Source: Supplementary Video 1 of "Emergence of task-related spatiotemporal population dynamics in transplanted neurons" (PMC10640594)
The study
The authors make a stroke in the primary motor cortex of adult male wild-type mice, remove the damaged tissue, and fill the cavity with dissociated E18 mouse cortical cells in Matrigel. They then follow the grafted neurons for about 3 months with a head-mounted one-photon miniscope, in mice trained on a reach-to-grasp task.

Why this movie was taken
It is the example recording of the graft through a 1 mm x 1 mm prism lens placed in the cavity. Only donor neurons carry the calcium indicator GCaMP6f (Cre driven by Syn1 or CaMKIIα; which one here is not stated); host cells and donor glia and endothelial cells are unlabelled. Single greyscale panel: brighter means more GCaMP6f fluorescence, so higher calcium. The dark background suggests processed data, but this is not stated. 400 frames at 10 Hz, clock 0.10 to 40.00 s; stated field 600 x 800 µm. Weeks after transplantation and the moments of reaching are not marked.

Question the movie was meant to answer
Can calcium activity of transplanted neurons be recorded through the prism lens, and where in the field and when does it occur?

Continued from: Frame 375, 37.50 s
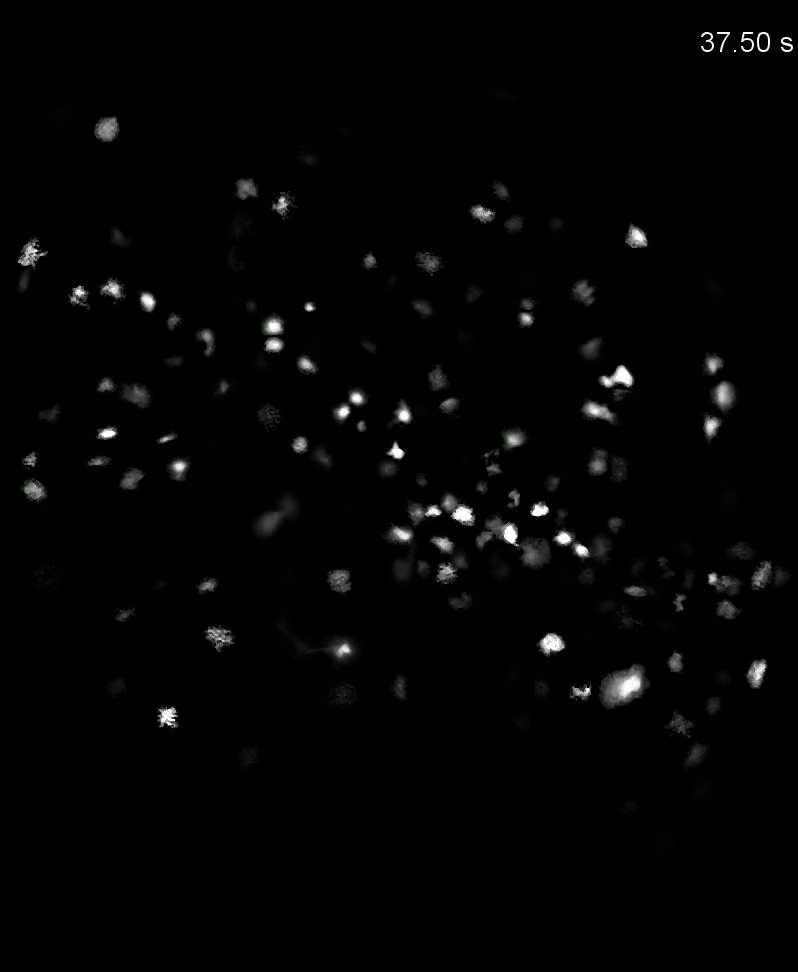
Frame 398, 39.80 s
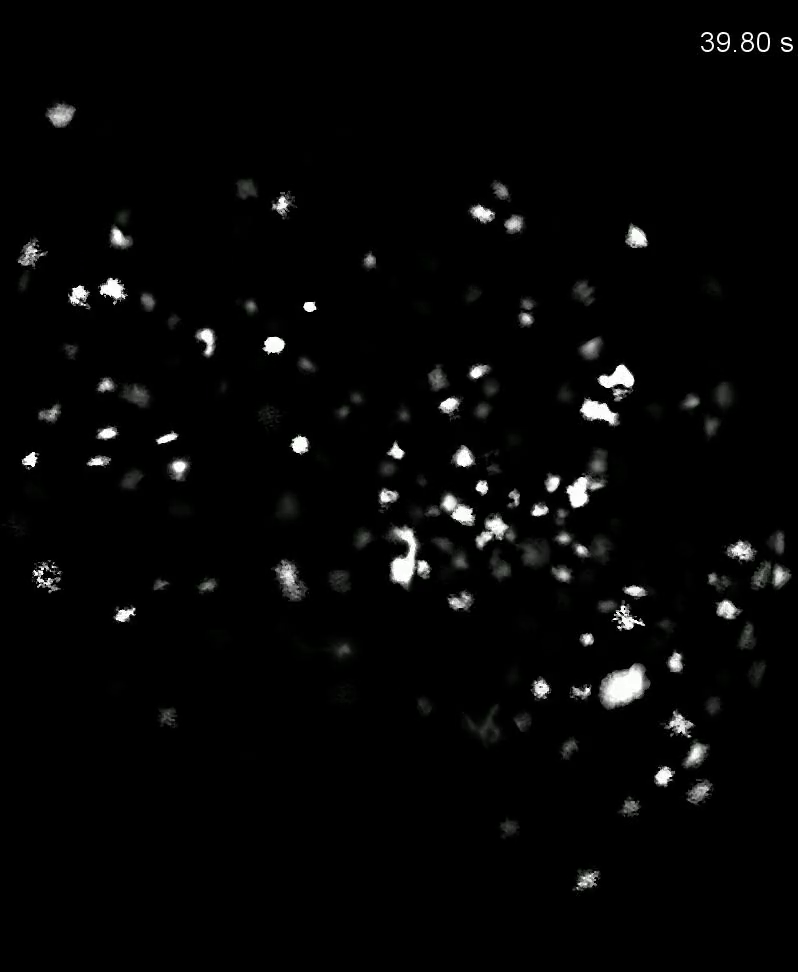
The graft passes through a quieter spell of staggered firing, then much of it is recruited again. From 37.9 to 39.0 s mainly small, changing sets fire. By 39.4 s more central cells rise, and by 39.8 s many donor neurons across the centre, band and both margins are bright or saturated. This comes about four seconds after the last broad event. The surges near 15, 19 and 20 s were about four and then one and a half seconds apart, and some fifteen seconds passed before the next, so the episodes show no fixed rhythm. Irregular host input or recurrent graft excitation could drive them.

The tip patch brightens by 39.0 s, just before the curved-process neuron fires strongly at 39.2 s; the latter dims and then saturates again by 39.8 s. This short lead fits shared input or coupling. The branched neuron fires by 39.2 s, its processes resolved, but is already dimming as others peak. The wide patch re-saturates, while the thin-neurite neuron simply keeps decaying at its usual slow rate, so recruitment remains selective even now.

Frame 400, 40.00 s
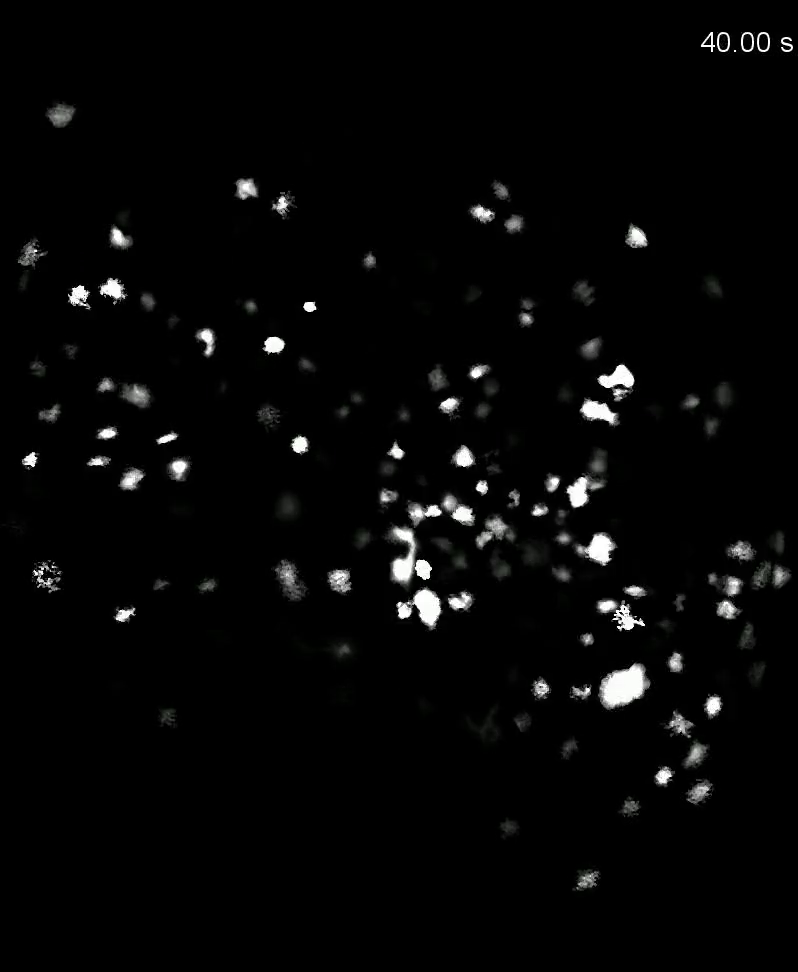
The broad recruitment is still drawing in grafted neurons when the recording ends. Three separate cells rise by 39.9 s, one near the wide patch and two toward the opposite side. By 40.0 s a tight cluster ignites beside the curved-process neuron: its large neighbour jumps from darkness to saturation within 0.1 s, with two smaller cells, as a large cell at the band's edge also saturates. The curved-process neuron led them and is already dimming slightly, and the branched neuron keeps fading. This order allows relay through graft synapses, but shared input, perhaps from host axons, reaching cells at different times fits equally well.

Over 40 s, calcium activity of many individual donor neurons can be followed through the prism, in the centre, band and margins alike. They fire in changing, partly overlapping groups, with irregular broad episodes. Whether that activity serves reaching cannot be judged from this movie.

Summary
The graft contains donor neurons whose firing admits calcium and raises GCaMP6f fluorescence. At any moment about 50 to 120 are active, out of some 240 that appear over the movie; most rise within tenths of a second and then fade, each with its own time constant, from about 0.3 s in the branched neuron to 2 s in the thin-neurite neuron. Activity moves between changing subsets: by 4.7 s the active set has largely turned over, and a compact set between the central group and the band fires together at 9.3 s. A lull near 28.0 s shows that firing is intermittent. Donor neurons hundreds of micrometres apart are recruited at 14.6 to 15.2 s, 18.6 to 19.0 s (with the densest central burst), 20.1 to 20.7 s, 34.7 to 36.0 s and 39.1 to 40.0 s, more often than independent firing would predict, always selectively and without a field-wide travelling front. Shared drive is likely, but host axons are unlabelled, so host input and graft synapses cannot be separated.

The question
The movie clearly answers the narrow question. Transplanted neurons yield calcium signals through the prism at roughly cellular resolution for 40 s, in the centre, band and both margins. The frames at 0.10, 9.30, 20.10, 32.70 and 40.00 s show different active sets at stable positions, and the curved-process neuron is bright at 0.10 s, weak at 9.30 and 32.70 s, and saturated at 40.00 s. The same cells appear in Supplementary Video 4, where the field's long axis is marked as about 800 µm of cortical depth, so the recording spans most of that depth. Timing is resolved only to 0.1 s, and saturation hides peaks. Each profile changes as one fixed shape with a near-exponential decay, as in movies rebuilt from one denoised trace per cell (PMC5871355). Simultaneous changes in a soma and its process, smooth decays and dark surroundings may therefore be partly imposed by processing. Graft age and any link to reaching remain unanswered.

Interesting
1. A population state may recur. Cells along one margin, with others in the band, are active together near 5 to 8, 15, 19 to 24 and 36 to 40 s and mostly quiet at 9 to 14 and 25 to 34 s. The leading shared pattern explains 15% of the variance, against 9% at most in time-shifted controls. The repeats are only partly alike, so confidence is moderate for a shared slow fluctuation and low for two discrete assemblies. Test with longer recordings aligned to reaching.

2. Broad recruitment is irregular, with gaps of about 4, 1.5, 15 and 4 s. It could reflect host barrages or immature recurrent excitation. The episodes exceed chance, but their cause is not known. Test by silencing host inputs or blocking graft synaptic release during imaging.

3. The forked profile beyond the thin neurite looks continuous with it, yet flashes alone at 16.7 s, stays dark when that soma flares at 19.7 and 23.6 s, and decays faster, at 1.5 against 2 s. In visual cortex, even distal tuft signals are strongly coupled to the soma (PMC6974354), so two touching neurons are more likely than one cell with an independent branch. Test with sparse labelling and two-photon imaging.

